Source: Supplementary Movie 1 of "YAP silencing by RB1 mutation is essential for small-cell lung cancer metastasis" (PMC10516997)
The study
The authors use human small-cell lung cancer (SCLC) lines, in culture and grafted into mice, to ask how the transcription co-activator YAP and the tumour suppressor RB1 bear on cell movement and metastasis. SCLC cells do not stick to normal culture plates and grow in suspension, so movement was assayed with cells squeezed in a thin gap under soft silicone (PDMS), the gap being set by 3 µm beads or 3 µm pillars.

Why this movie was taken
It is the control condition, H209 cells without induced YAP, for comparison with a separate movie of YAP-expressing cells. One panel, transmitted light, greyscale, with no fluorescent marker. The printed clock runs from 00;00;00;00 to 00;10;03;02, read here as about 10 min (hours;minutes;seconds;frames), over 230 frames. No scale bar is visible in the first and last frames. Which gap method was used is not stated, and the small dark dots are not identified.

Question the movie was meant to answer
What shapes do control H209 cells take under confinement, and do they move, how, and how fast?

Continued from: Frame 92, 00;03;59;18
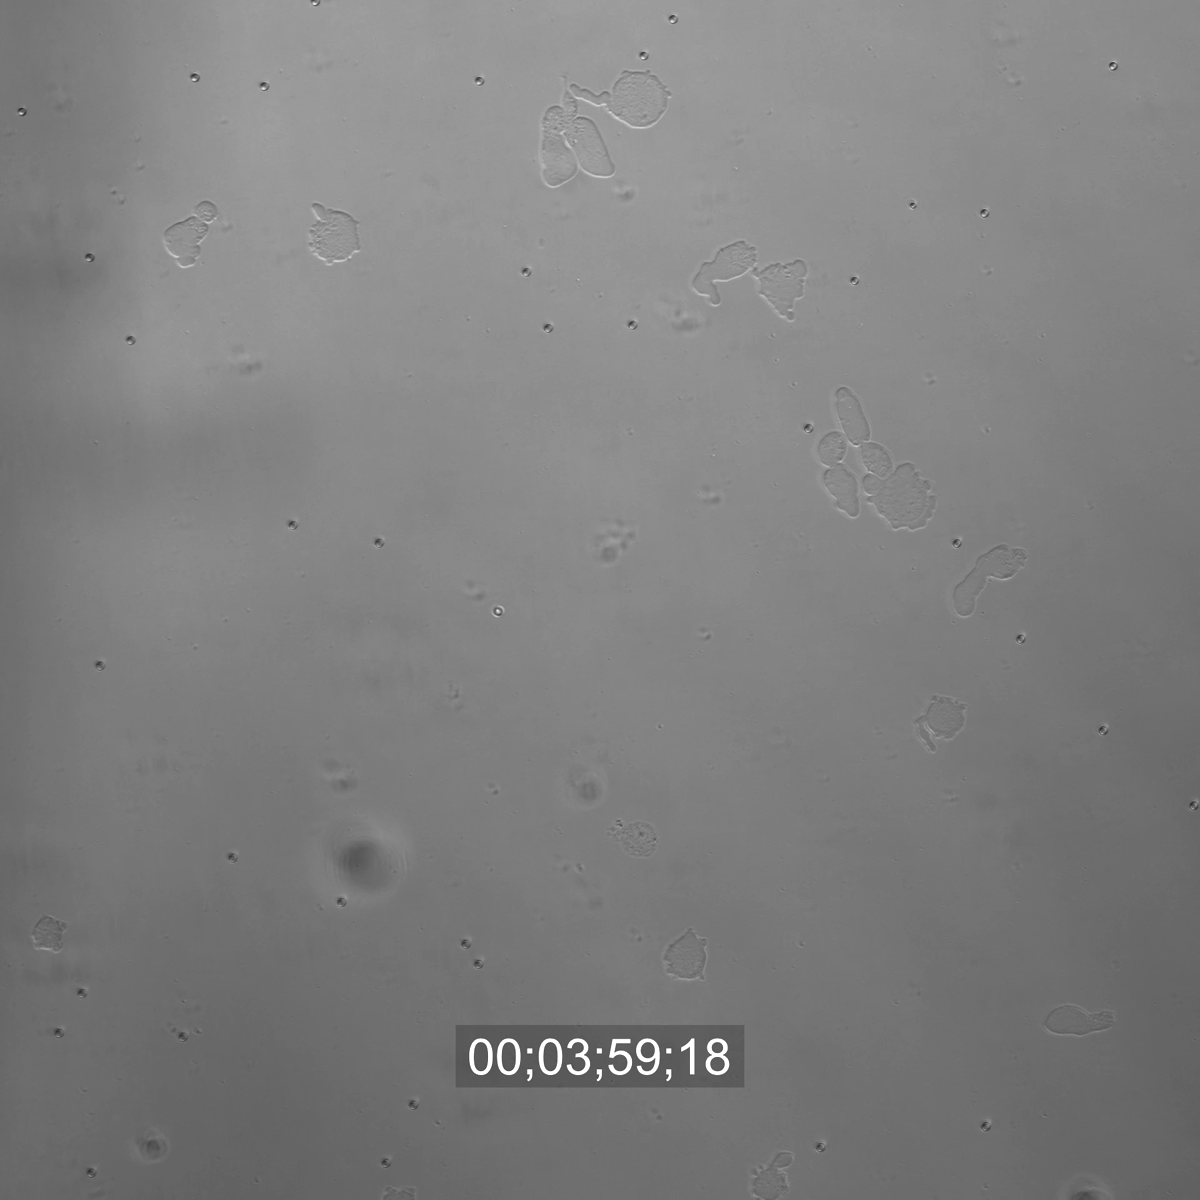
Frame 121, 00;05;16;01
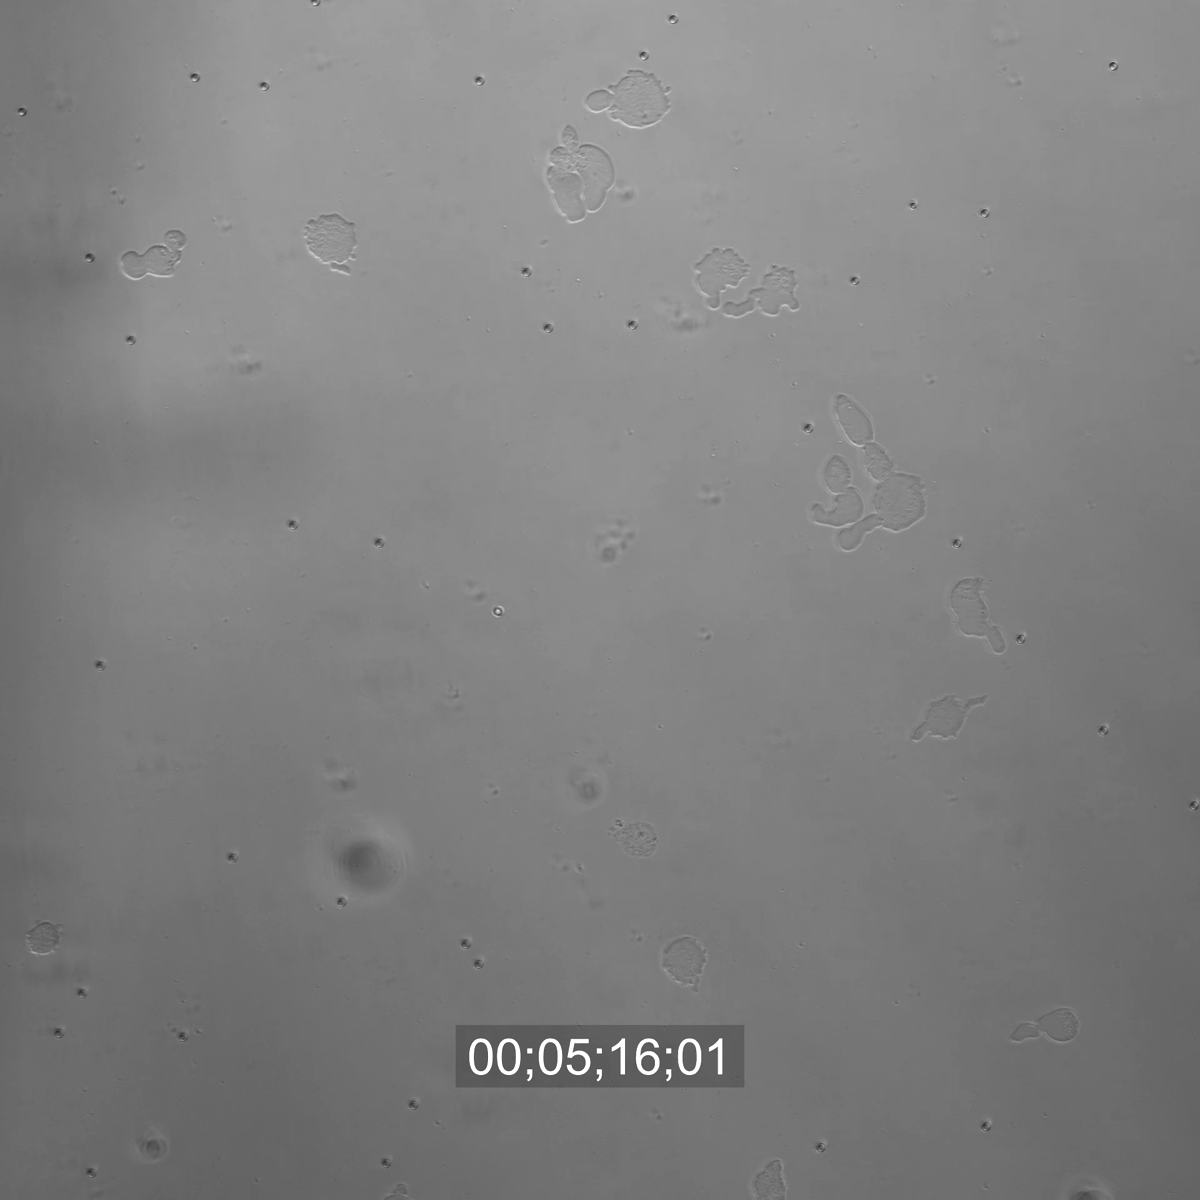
The migrators keep travelling but re-aim by replacing the front, so having one dominant outlet at a time seems to matter more than keeping the same one, a refinement of my persistence idea. The upper-left cell does not complete the turn its flank lobe had begun: within about 20 s that lobe is absorbed and a necked one opens at the other corner of the front. This fills and veers the cell the opposite way, towing the rear knob about 13 µm in 76 s (about 10 µm/min if the dots are 3 µm beads). The far-right cell draws its rear into its broadening front, then late on extends a finger sharply off-axis. The lower-right cell keeps its heading but alternates phases, first absorbing its tail with little frontal gain, then pushing out a necked lobe. Probably the contracting rear recharges pressure until front cortex yields.

The lobed group in the top cluster also shifts about 11 µm away from its round neighbour, whose thin arm becomes a rounded lobe.

By contrast, the isolated roundish cell at right extends two opposing arms and stays put, as balanced forces would predict. In the separated pair, the right-hand cell reaches back toward its neighbour without its body travelling. The cell near the clock flattens its apex and opens a small point on the opposite side.

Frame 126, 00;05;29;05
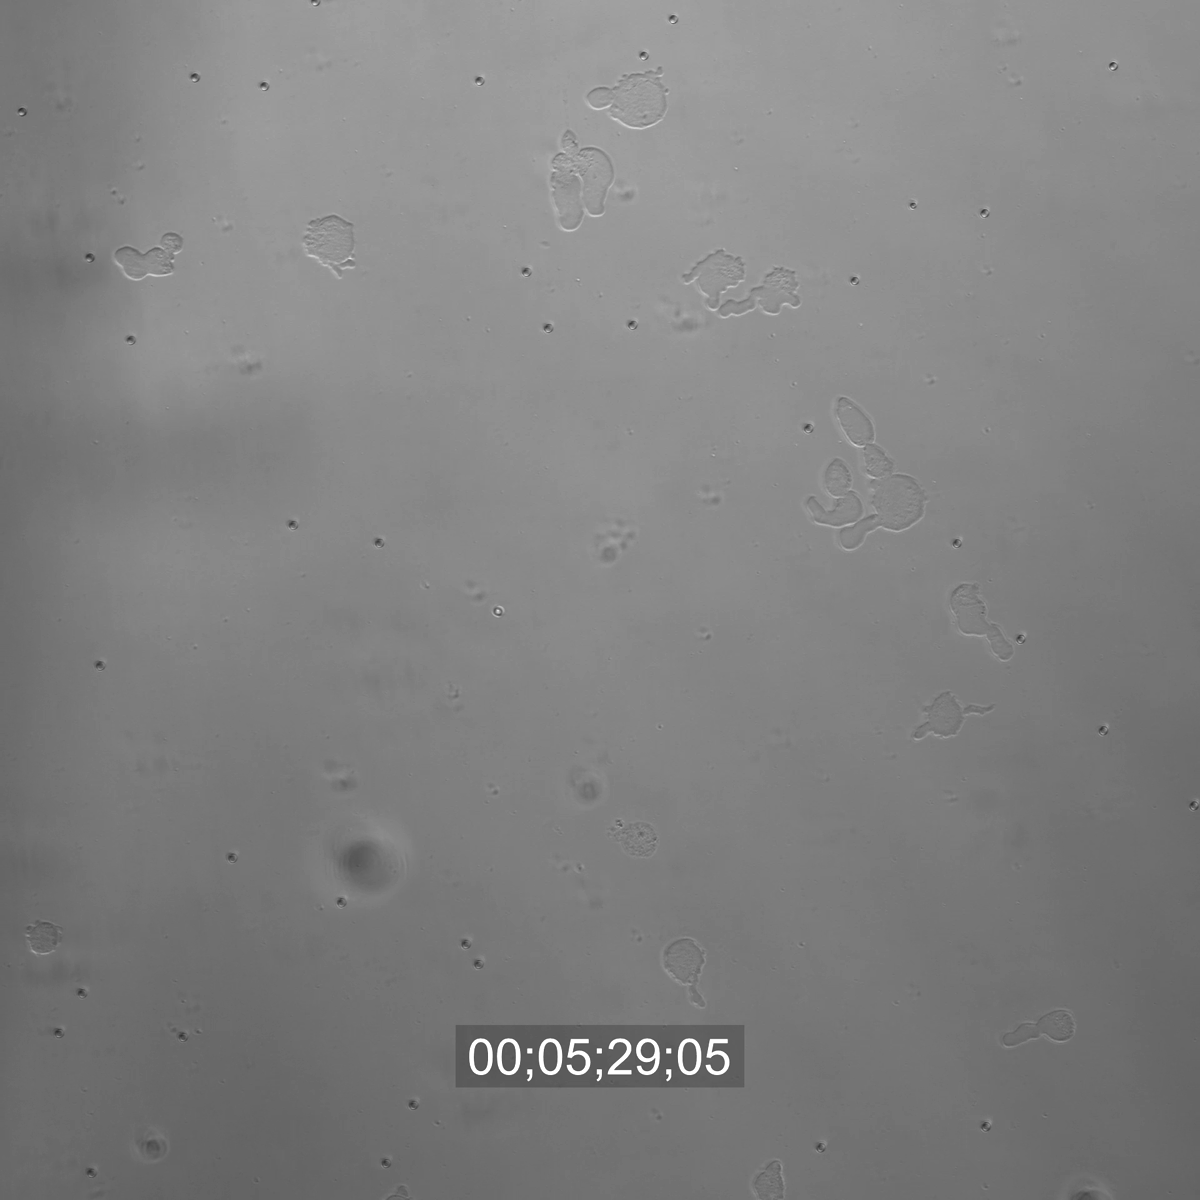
The cell near the clock breaks symmetry: from the side opposite its former apex, it drives out a small point about 5 µm as a thin finger (if the dots are 3 µm beads), much of it in the first 8 s, while the rest of its outline smooths. Its body barely moves. The round cell of the top cluster and the large cell in the right-hand cluster also become smoother while each keeps a large protrusion. Perhaps one open outlet lowers pressure elsewhere, so fewer small blebs form, although cortex strengthening could do the same.

The migrators continue at roughly their earlier pace. The far-right cell feeds its off-axis finger, gaining about 4 µm while its rear follows by about 2 µm, so the finger is becoming its new front. The lower-right cell lengthens its necked lobe about 3 µm but draws in its rear only about 1 µm, now in its protrusive phase. The upper-left cell moves front and rear together by about 2 µm.

The isolated roundish cell at right still has opposed arms and stays put, even as one lengthens.

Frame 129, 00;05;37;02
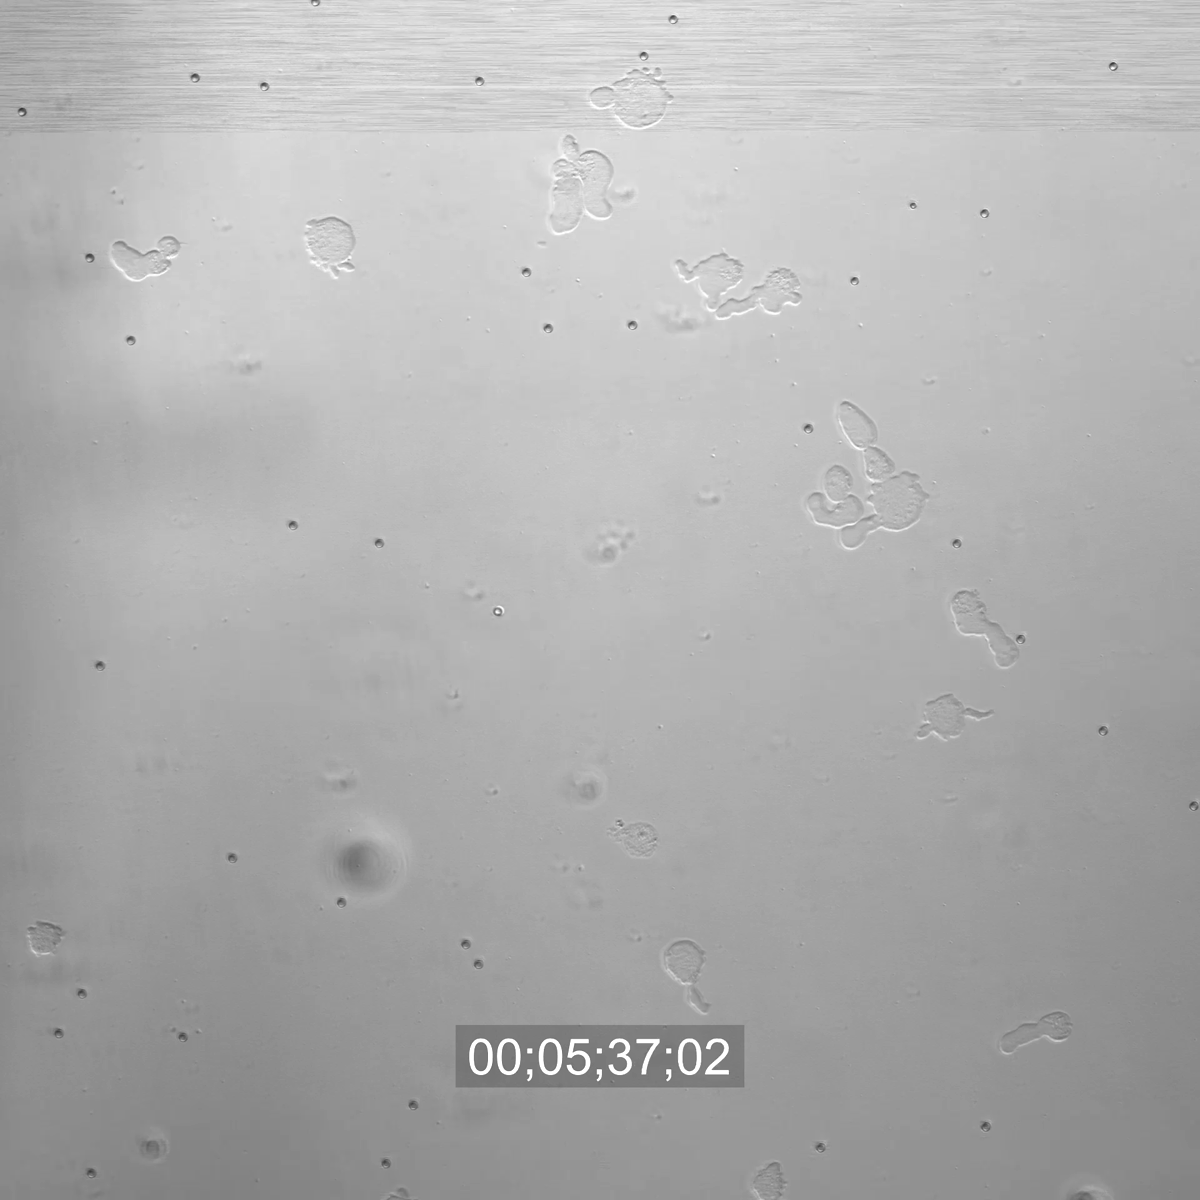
The far-right migrator converts its off-axis finger into a full leading lobe: in about 8 s the finger and neck widen while the body behind shrinks to a bumpy rear. Front and rear each shift roughly 2 µm (if the dots are 3 µm beads), as expected if a contracting rear drives cytoplasm into the new outlet. The lower-right cell also fills its necked front lobe as its rear rounds up. The upper-left cell merges its front lobes, smoothing the constriction between them, and its rear knob follows by about 1–2 µm.

The cell near the clock lengthens its finger slightly, and the left-hand cell of the pair extends its outer arm by about 3 µm, both with little body movement. The large cell in the right-hand cluster regains bumps while keeping its big protrusion, weakening my idea that one outlet suppresses smaller blebs, though brighter illumination makes small bumps easier to see.

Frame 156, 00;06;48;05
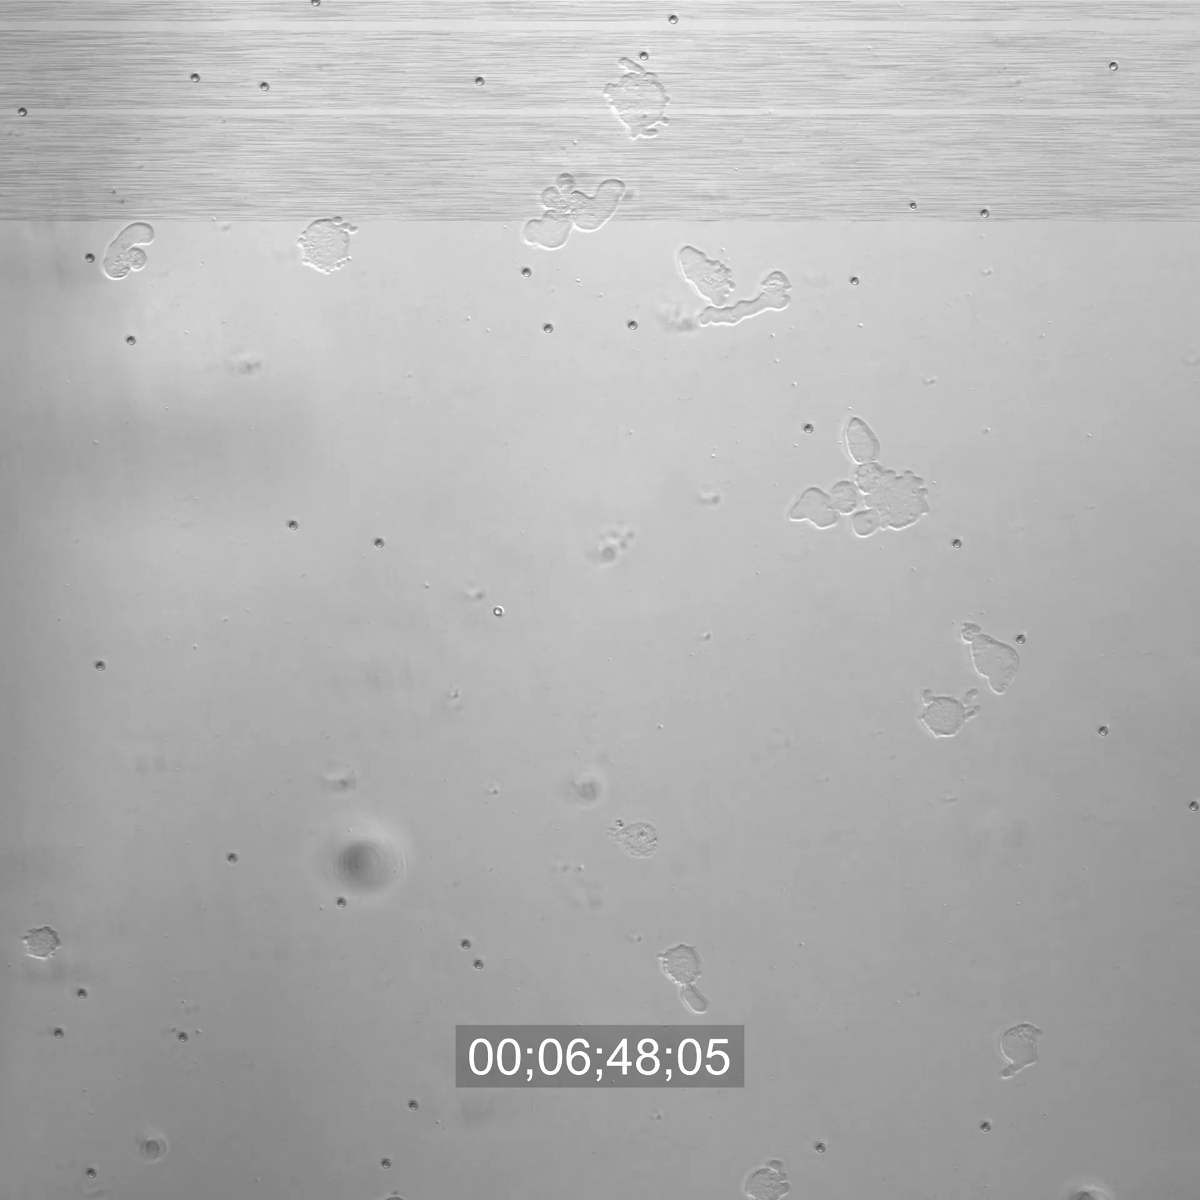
The three migrators keep towing their rears but are re-aiming, so turning costs them net distance. The upper-left cell swings its front right round: a new lobe pushes out sideways, lengthens past the rear knob and hooks back, so its tip now points almost opposite to the old heading. The rear knob moves about 11 µm in 71 s, but the whole cell is displaced only about 6 µm (if the dots are 3 µm beads). The far-right cell empties its rear into a broad body with a narrowed tip, front and rear each gaining about 10 µm. The lower-right cell draws its rear in by a similar distance, then pushes a new lobe at an angle to its old heading. Probably rear contraction continues while the weakest cortex shifts.

The right-hand cell of the pair, long stationary, now empties its body into an elongating arm and begins to draw in its rear. The cell near the clock widens its finger into a lobe, yet its body stays.

Large outlets can also be withdrawn. The top round cell loses its side lobe and the isolated cell its opposing arms; both return to short bumps in place, probably as cortex re-forms and contracts.

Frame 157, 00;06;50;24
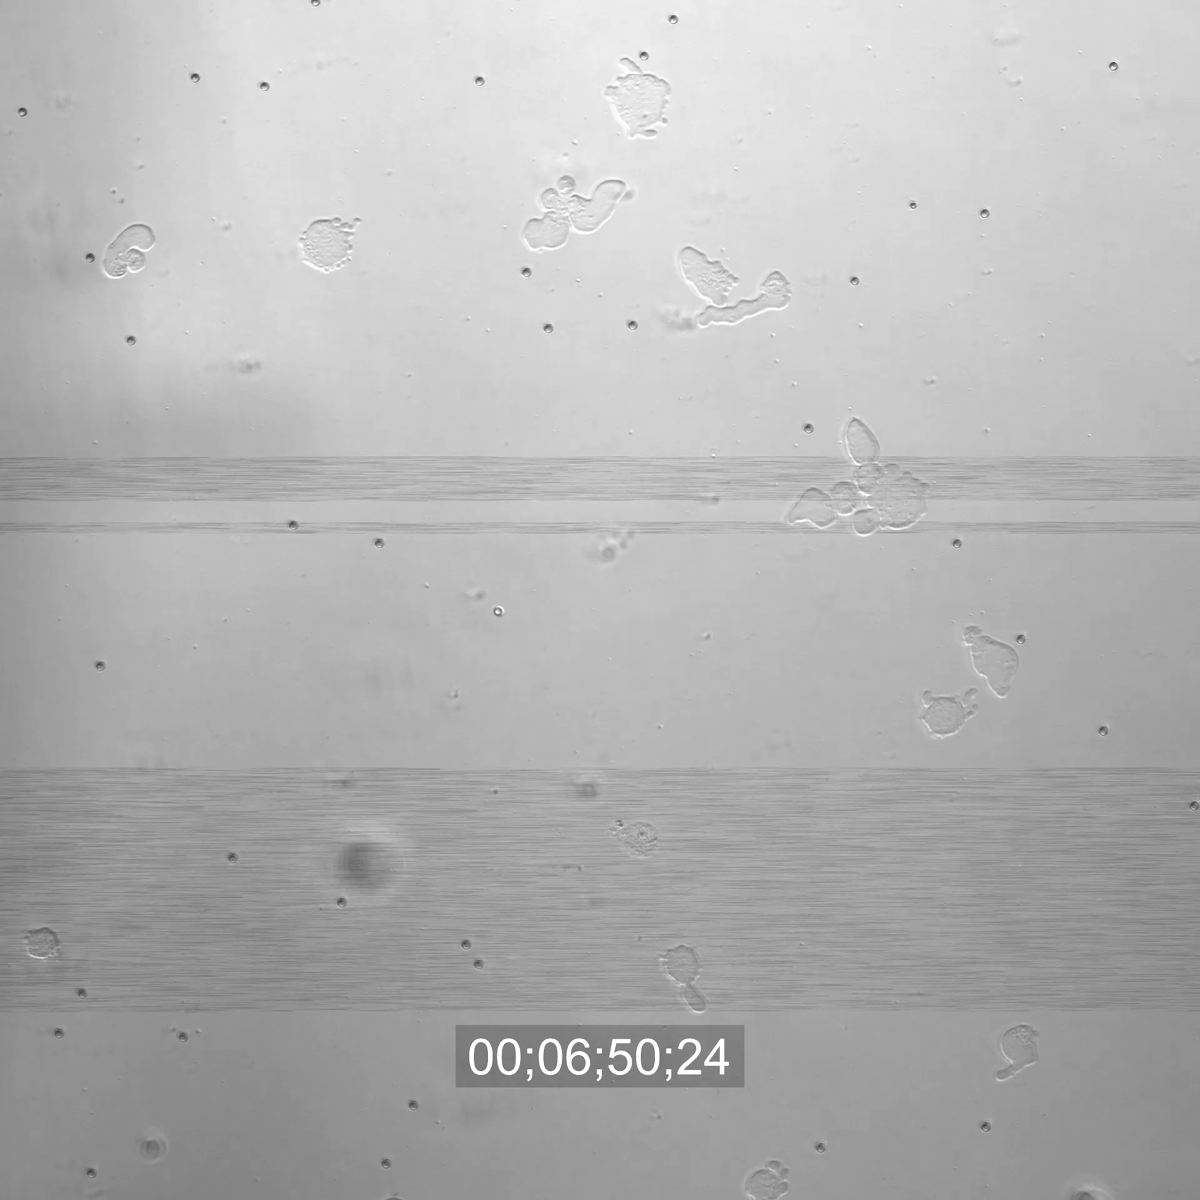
The migrators continue the courses they had just set, with shifts of about 1 µm or less in one image step of about 5 s (if the dots are 3 µm beads). The lower-right cell makes the clearest change. Its new angled lobe lengthens by roughly 1–2 µm while the broad body behind it barely moves, so this is the protrusive phase of its alternating cycle, probably cytoplasm entering a fresh outlet before the rear is pulled in. The far-right cell advances its narrowed tip and draws in its rear knob together, by about 1 µm. The upper-left cell keeps its curved front lobe with little net travel. An interval this short does not change the speed estimates.

The pair, the cell near the clock and the granular cell hardly change, and the roundish cells still bleb in place. The large cell in the right-hand cluster looks less bumpy, but streaked illumination bands cross it, so I would not read that as bleb loss.

